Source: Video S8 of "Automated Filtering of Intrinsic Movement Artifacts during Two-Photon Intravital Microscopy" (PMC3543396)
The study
The authors image nervous tissue in living, isoflurane-anaesthetised mice by two-photon microscopy. They test an ImageJ macro meant to deal with image movement caused by breathing, heartbeat, and muscular and vascular tone.

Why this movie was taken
It compares processing options on one recording of the brain cortex of a Thy1-eCFP; CX3CR1-eGFP mouse. Microglia (GFP) are pseudo-coloured white; Thy1-CFP, which labels axons, is blue; blood vessels filled with Texas Red-dextran are red. All three panels show the same recording: left, original; centre, after a Kalman filter, which uses previous frames to reduce noise; right, Kalman filter plus x-y alignment with JavaSIFT. The dashed circle marks a blood vessel, as an aid for judging movement. The scale bar appears to read 15 µm. A clock under the left panel starts at 0 and ends at about 39 min (last digits hard to read). The frame interval is not stated, nor whether frames were removed.

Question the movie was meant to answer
How do the tissue and the microglial processes appear over time in the original and in each processed version?

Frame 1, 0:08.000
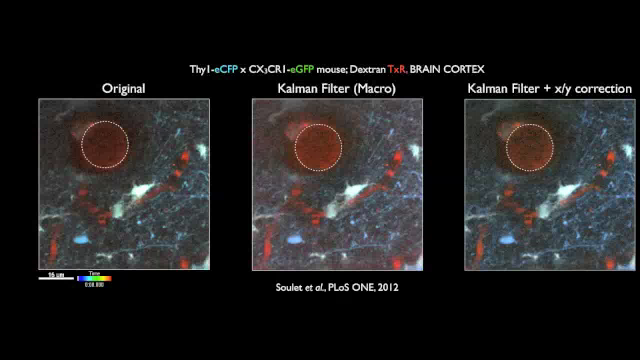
This is living mouse cortex, where neurons, microglia and blood vessels lie within micrometres of each other. Thy1-CFP marks a subset of neurons, whose thin axons cross the neuropil here. CX3CR1-GFP marks microglia, the resident immune cells. In healthy cortex their bodies mostly stay put, while fine actin-driven processes extend and retract over minutes, sampling synapses and vessel walls. Texas Red-dextran fills the plasma, so it outlines the vessel lumen while red cells exclude it.

At the start, a brightly labelled microglial body with tapering extensions lies against a narrow, capillary-sized vessel. A dimmer GFP-positive lobe sits beside it, joined to it by thin processes, so it may be a second cell or a broad process of the same one. On a capillary these are most likely microglia: elsewhere in mouse cortex, microglia were the only myeloid cells found associated with capillaries [PMC12216979]. The capillary's dextran signal is broken into segments, probably by blood cells or by the vessel leaving the focal plane. The circled vessel is far wider, roughly 20 µm, and contains dimmer dextran; a faint GFP-positive profile with dextran-bright spots lies along its wall, where a perivascular macrophage would be expected. A compact CFP-filled profile may be a neurite cut across or a swelling.

Nothing here suggests injury, but one frame cannot show motility or flow. Breathing, heartbeat and vascular tone also displace the tissue, so the test is whether true process movement can be separated from whole-tissue shifts.

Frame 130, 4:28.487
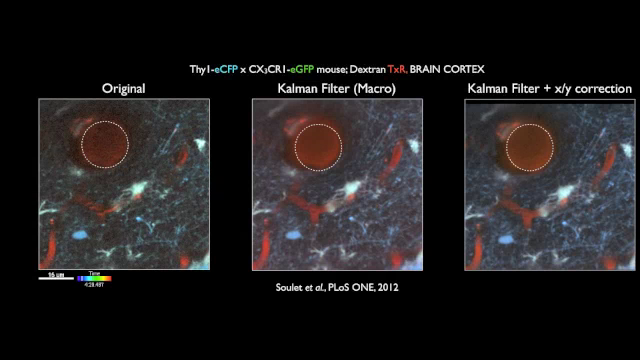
Blood probably moves through this capillary in a stop-and-go fashion. For most of the first minute a short block of dextran in its upper limb stays in one place, as stationary plasma between blood cells would. Then, between about 2 and 4.5 minutes, the gaps there and at the fork change from sample to sample, as expected if blood cells keep displacing labelled plasma, although sampling every few seconds is too slow to follow single cells. Kalman filtering blends these moments into a nearly continuous, branching lumen, so it shows the vessel's path but hides the passing cells.

The bright microglial body holds its place on the vessel wall, which fits stationary surveillance. From about 1 minute its thin processes arch to the dimmer lobe and enclose a spot of dextran, so body and lobe are probably parts of one microglial arbor around a capillary branch. A small GFP-positive tuft appears on the opposite side from about 3.5 minutes, possibly a process growing into view.

Focus is a serious alternative. Early on, the vessel segment along this cell vanishes within seconds; by the end, the lobe fades as dextran signal crosses it and a CFP-filled neurite appears nearby. Such joint changes point to axial tissue movement, which x-y alignment cannot undo, rather than to microglial retraction or axon growth.

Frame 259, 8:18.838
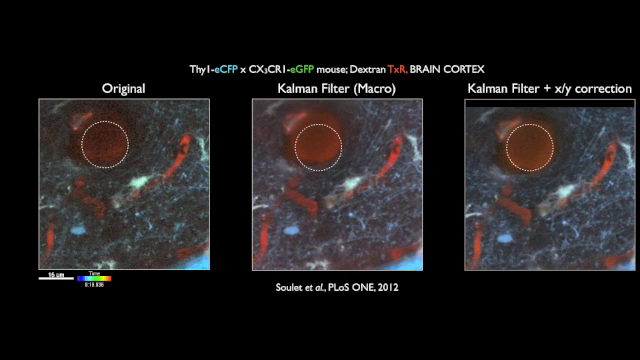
Flow in the upper capillary has probably stalled for a while. A sharp-ended block of dextran stays in the same stretch of lumen from about 5 to 6.5 minutes, while blood cells in a flowing capillary would rearrange it in every sample. The pattern then shifts, and from about 8 minutes a dark core a few micrometres across sits in one spot with dextran around it. A blood cell held in the lumen would do this; a bulging endothelial nucleus or a vessel bend is also possible. In other mouse work most capillary stalls lasted less than 8 seconds [PMC10495839], so this would be a long one.

The tissue is also moving through the focal plane. The lower microglial processes fade, return and fade again, often as a thin CFP-filled neurite comes into view. Microglia do not usually withdraw and rebuild whole arbors in such lockstep with neurites. By the end the dextran-filled capillary runs continuously toward the bright microglial body, while the lobe beside it shows thin branches instead of a compact profile; the plane has probably shifted.

The tuft beside the bright body breaks into puncta and is then largely lost. It is already faint while the lower processes are still in focus, so true process turnover remains plausible.

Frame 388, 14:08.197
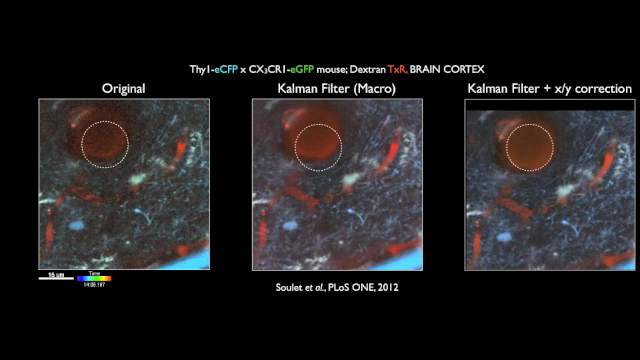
The microglia are probably remodelling their processes while the plane also creeps in depth. The bright body stays on the vessel wall while its GFP-positive arbor shifts from one side to the other: the thin branches near the vessel fork thin out and are lost by the end, and on the opposite side an extension broadens into a fan by about 11 minutes, then lengthens and curls toward the capillary by about 13. This takes about three to four minutes, which suits actin-driven surveillance. The compact CFP profile and the upper capillary stay in view throughout, which argues against one large plane shift.

Depth still matters. The body's GFP signal keeps dimming, the lower processes have largely gone, and a CFP spot and neurite join into one fibre and separate again several times. The microglial processes at the field edge, across the capillary, become more elaborate but also break into a row of regular short strokes, so tissue pulsation during scanning may add to their texture. The final detachment of the new tuft may therefore be only apparent.

The dark core in the upper capillary keeps its place until about 12.5 minutes, too long for a blood cell in free flow, while the dextran at the fork keeps rearranging. Kalman filtering keeps the fading branches visible longer than they last in the original.

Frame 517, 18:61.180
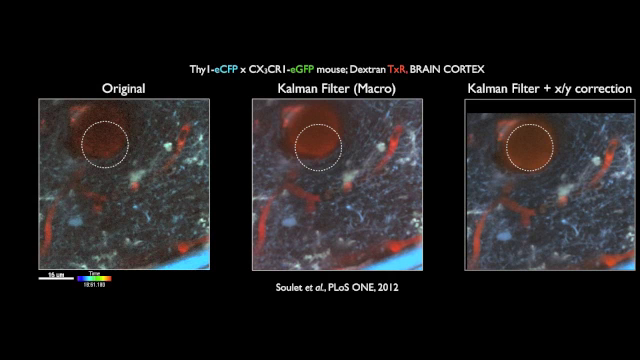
A microglial process is probably condensing into a bulbous tip beside the capillary. The GFP-positive extension between the bright body and this vessel spans toward the wall, gathers into a broad knob against it at about 16.5 minutes, then shrinks over the last two minutes to a compact profile about 3 µm across, just off the wall. Meanwhile the arbor across the capillary brightens, loops around the vessel end and fades. The knob could be a terminal of either cell; a process turning end-on or a small passing cell would look similar.

Sideways drift is not the cause, since the body and CFP neurite keep their positions relative to one another. Depth is a real alternative: the body's GFP signal keeps falling, and at about 15 minutes the capillary link and a long axon come into view for only a few seconds before going again, faster than either could grow.

Other GFP-positive processes also come and go: a beaded cluster near the left-hand vessel appears and disperses, and another emerges above the large lower vessel. The left-hand cluster, the field-edge arbor and the dextran in the fork carry similar comb-like strokes at the time, so this texture is probably tissue pulsation during scanning rather than process structure.

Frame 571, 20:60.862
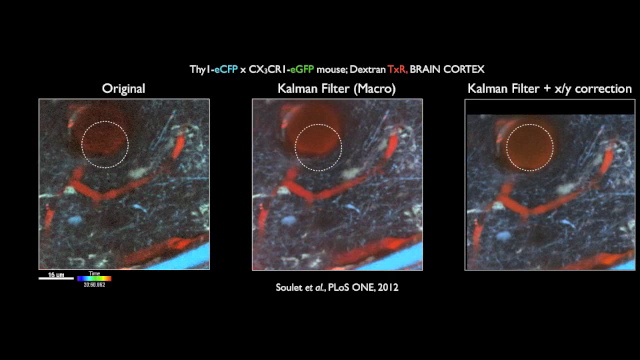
The cortex has probably moved axially, bringing a different slice of the same capillary network into focus. At about 19.4 minutes, within roughly ten seconds, the isolated dextran spot beneath the bright microglial body is replaced by a continuous lumen joining the fork on one side and the upper capillary on the other. A GFP-positive process beside the fork and several long CFP axons come into view with it, the compact CFP profile brightens, and the lower microglial arbor fades. New perfusion would not reveal axons, and no axon grows this fast. The link breaks midway and then re-forms, so the plane appears to waver before ending nearer this vessel; passing blood cells could add to the gaps.

The microglial body stays beside the now-continuous capillary, which strengthens the juxtavascular reading. A short side branch, also filled with dextran, rises from the fork next to the GFP-positive process. A dark, rounded area below the lumen is probably an unlabelled cell body excluding labelled neurites.

The compact GFP-positive profile beside the upper capillary fades, partly returns when the capillary link weakens, then is lost again. Its visibility follows the plane, so its condensation in the last interval may owe much to focus.

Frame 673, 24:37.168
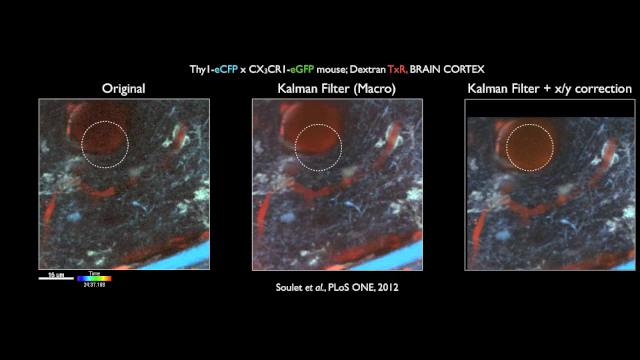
The cortex is probably shifting axially again, carrying the plane off the capillary linked up in the last interval. The long CFP axons near its upper limb flicker and fade, and are gone by about 23 minutes. The dextran-filled fork loses most of its signal in under a minute, between about 22 and 22.7 minutes, and fragments, while branched GFP-positive arbors replace the compact profile beside it and fill out at the field edge. The large lower vessel dims about a minute later. The left-hand capillary brightens instead, so general dextran loss is unlikely, although altered local flow could contribute to the gaps. Matching serration in the fork and nearby microglial branches suggests pulsation during scanning.

Around the upper capillary, some microglial movement may be real: from about 21 minutes GFP-positive processes line both sides while its dextran is still bright, then form a loop as it dims. This fits processes surveying the vessel wall, but the loss of the axons leaves focus as an alternative. The hazy microglial body beside the mid-capillary keeps its place but goes on fading; the central CFP neurite and the lower microglia stay put. Kalman filtering retains a continuous fork after the original has lost it.

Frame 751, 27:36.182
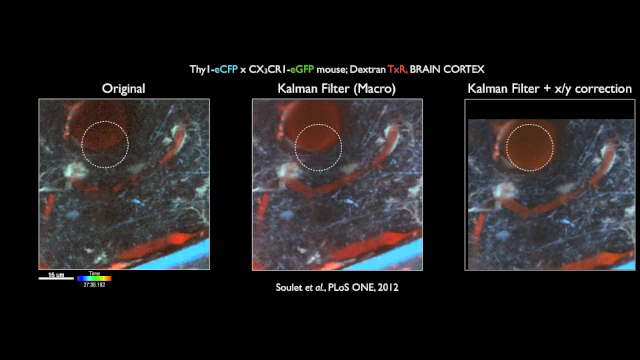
The cortex is probably sliding back along the optical axis, reversing the last shift. At about 26.3 minutes the long CFP axons beside the upper capillary and the dextran-filled link flash into view within a few seconds, partly go, and then return to stay as another axon appears below the capillary's middle portion. At the field edge, bulky GFP-positive clumps give way to thin branches over about two minutes. Such joint changes argue against microglial retraction, though some remodelling could be hidden within them.

Beside the fork, the spread-out arbor is replaced by a rounded GFP-positive profile roughly 8 µm across with faint dextran signal at its centre. It lies where a side branch of the capillary rose from the fork a few minutes ago, so it is probably a microglial body or processes wrapped around that branch.

The large lower vessel changes most: dextran outlines a dark core, fills it as the axons flash in, extends along the lumen, and then outlines the core again. A core that closes and reopens in the same place is more likely a fixed structure entering and leaving the plane than a passing blood cell; a bulge in the wall or a gap between two lumens would fit. The left-hand microglia and the central CFP neurite keep their positions.

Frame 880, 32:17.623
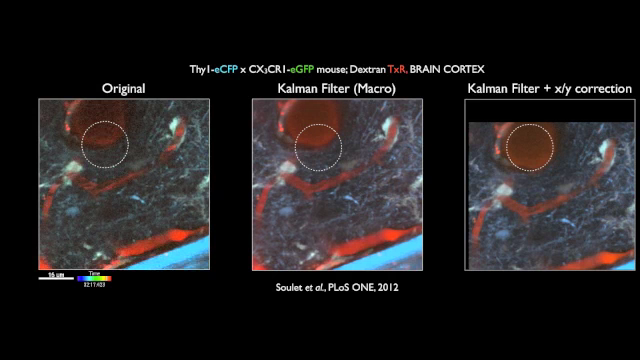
The cortex probably passes through about one more cycle of axial movement, and neurons, microglia and vessels show it together. After fading at about 28.3 minutes, two long CFP axons sharpen within about half a minute as the capillary lumen becomes continuous, persist for roughly two minutes, then disappear by about 31.5. The central CFP neurite breaks up and dims when these axons are clearest, then brightens as they go, as expected of fibres at slightly different depths. Over the same cycle the field-edge arbor sharpens into thin branches and blurs again.

The rounded GFP-positive profile beside the fork follows the same schedule in a telling way: while the axons are in view its centre fills with dextran and its GFP falls, and as they go it returns to a compact GFP-bright body. One slice therefore shows a capillary lumen and the next shows GFP covering it, which favours a microglial body or process wrapped over the vessel rather than a short-lived extension. In other mouse cortex, capillary-associated microglia commonly lie along, wrap around or sit at the forks of capillaries [PMC8421455].

The end state is not an exact reversal. The capillary keeps much of its length and the large lower vessel stays bright, perhaps because lumens span more depth than axons. Microglial signal near the upper capillary gathers into a bulky clump at its tip. This could be real process remodelling, but a different resting depth remains possible.

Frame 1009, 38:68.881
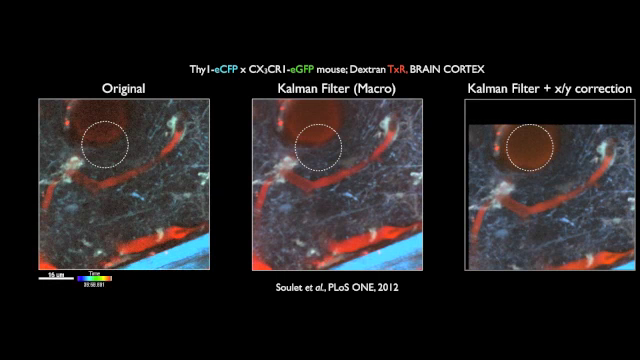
The cortex probably goes through several more axial excursions, ending back near the depth of the linked capillary. The capillary's dextran breaks up by about 33 min, relinks at about 34.4, shrinks again to the fork and one bright spot by 35, relinks at 36, then drops to a faint fork and spot at about 36.2 before the lumen is continuous at the end. The last drop and recovery each take only a few seconds. The central CFP neurite splits into a spot and a thin fibre, then rejoins, while short GFP-positive processes below it appear and fade. Vessel, axon and microglia reversing together argues against separate perfusion failure and process turnover.

One change does not reverse. A GFP-positive profile appears faintly at the wall of the large lower vessel at about 34.3 min, beside those short processes, then brightens and lengthens to 4–5 µm across the vessel edge, standing out against the refilled dextran. Lasting minutes in one place, it is not a freely flowing cell. A microglial process reaching the wall, a perivascular macrophage or an adherent monocyte would fit; so would a structure already there, brought in by the slow depth drift.

The rounded GFP-positive profile beside the fork ends irregular and branched, so its compact outline depends on depth. Microglia around the upper capillary tip again form a loop.

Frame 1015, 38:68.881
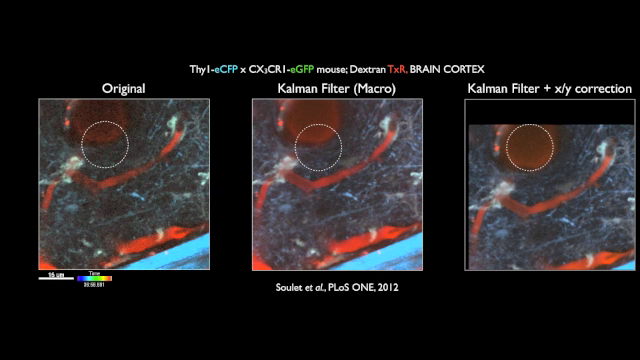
The cortex shows no new activity here. The clock has stopped at its final reading, and the dextran gaps in the capillaries, which kept rearranging while blood flowed, are now fixed. The movie is almost certainly holding its last image, so this stillness says nothing about arrested flow, resting microglia or a cell adhering to the vessel wall.

The held image does show how far the tissue has travelled. In the original, the large dextran-filled vessel has slid roughly 10 µm partly out of its circle, whereas x-y alignment keeps it inside. The capillary, microglia and axons keep the same arrangement around it in both, as expected if the cortex drifted as a block. Earlier statements that cells "held their places" therefore apply relative to neighbouring tissue, not to the microscope. Alignment removes this sideways drift, but the depth shifts remain, so the microglial process turnover suggested earlier stays only probable.

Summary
In this living cortex, microglia, Thy1-CFP axons and perfused vessels share a few micrometres of tissue. At the start, a bright branched microglial body sits on the wall of a fragmented capillary. Flow there is probably stop-and-go: dextran gaps change from sample to sample at 2–4.5 min, but a block of dextran stands still at about 5–6.5 min and a dark core holds its place from about 8 to 12.5 min. Between about 9 and 14 min, GFP-positive processes probably remodel over minutes, as in normal surveillance.

Tissue movement then dominates. From about 19.4 min the capillary joins into a continuous lumen as long CFP axons appear, then fragments and relinks in repeated cycles up to the end at about 37 min. Several of these switches take only seconds, and vessels, axons and microglia change together, which points to shifts in depth rather than to lost flow or retracting processes. The authors label this recording's motion as arising from vascular tone in Video S2.

The cortex also drifts sideways as a block at a nearly steady 0.3 µm/min, reaching about 5 µm at 14 min and 11 µm at the end. Meanwhile the bright body fades steadily to background by about 33 min, although new, brighter GFP-positive cells come into view. A slow net depth drift explains this better than bleaching.

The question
The movie answers this partly. In the original, microglial processes look grainy and the circled vessel slides progressively out of its circle. Kalman filtering smooths processes and capillaries, but the vessel still leaves the circle, and fading branches or passing blood cells blur across time. Adding x-y alignment keeps the vessel in its circle, with an empty border growing as field is lost, so neighbouring cells can be compared in place.

Lateral stabilisation is therefore clear. True microglial motility is not: all three versions keep the depth shifts, and there is no z-stack, measured process length or alignment-only panel.

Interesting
1. A rounded GFP-positive profile covers a side branch of the capillary fork. At 29–31 min its centre fills with dextran as its GFP falls, and later both reverse. This suggests a microglial body wrapped around a capillary, with moderate confidence. A z-stack would test it.

2. The standing dextran block and dark core suggest a capillary stall of a minute or more. A leukocyte held in the lumen would fit the core; an endothelial nucleus or vessel bend is also possible. Confidence is moderate for the block and low for the core. Line scans and leukocyte labelling would separate these.

3. A GFP-positive profile with dextran-bright spots lines the wall of the circled vessel from the first frame and is clearest after 20 min. It could be a perivascular macrophage holding dextran or autofluorescent granules, or a small branch vessel beside a microglial process. Confidence is low to moderate. CD206 or Lyve1 staining would test this.

4. A GFP-positive profile appears at the wall of the large lower vessel at about 34.3 min and persists to the end. Its persistence is clear, but depth drift could have revealed it, and it could be a microglial contact, a macrophage or a monocyte. Faster z-stacks and CCR2 reporter mice would help. Beside this vessel, a broad, sharp-edged band in the CFP channel, seen from about 5 min, seems too wide for an axon; collagen giving second-harmonic signal is one guess.

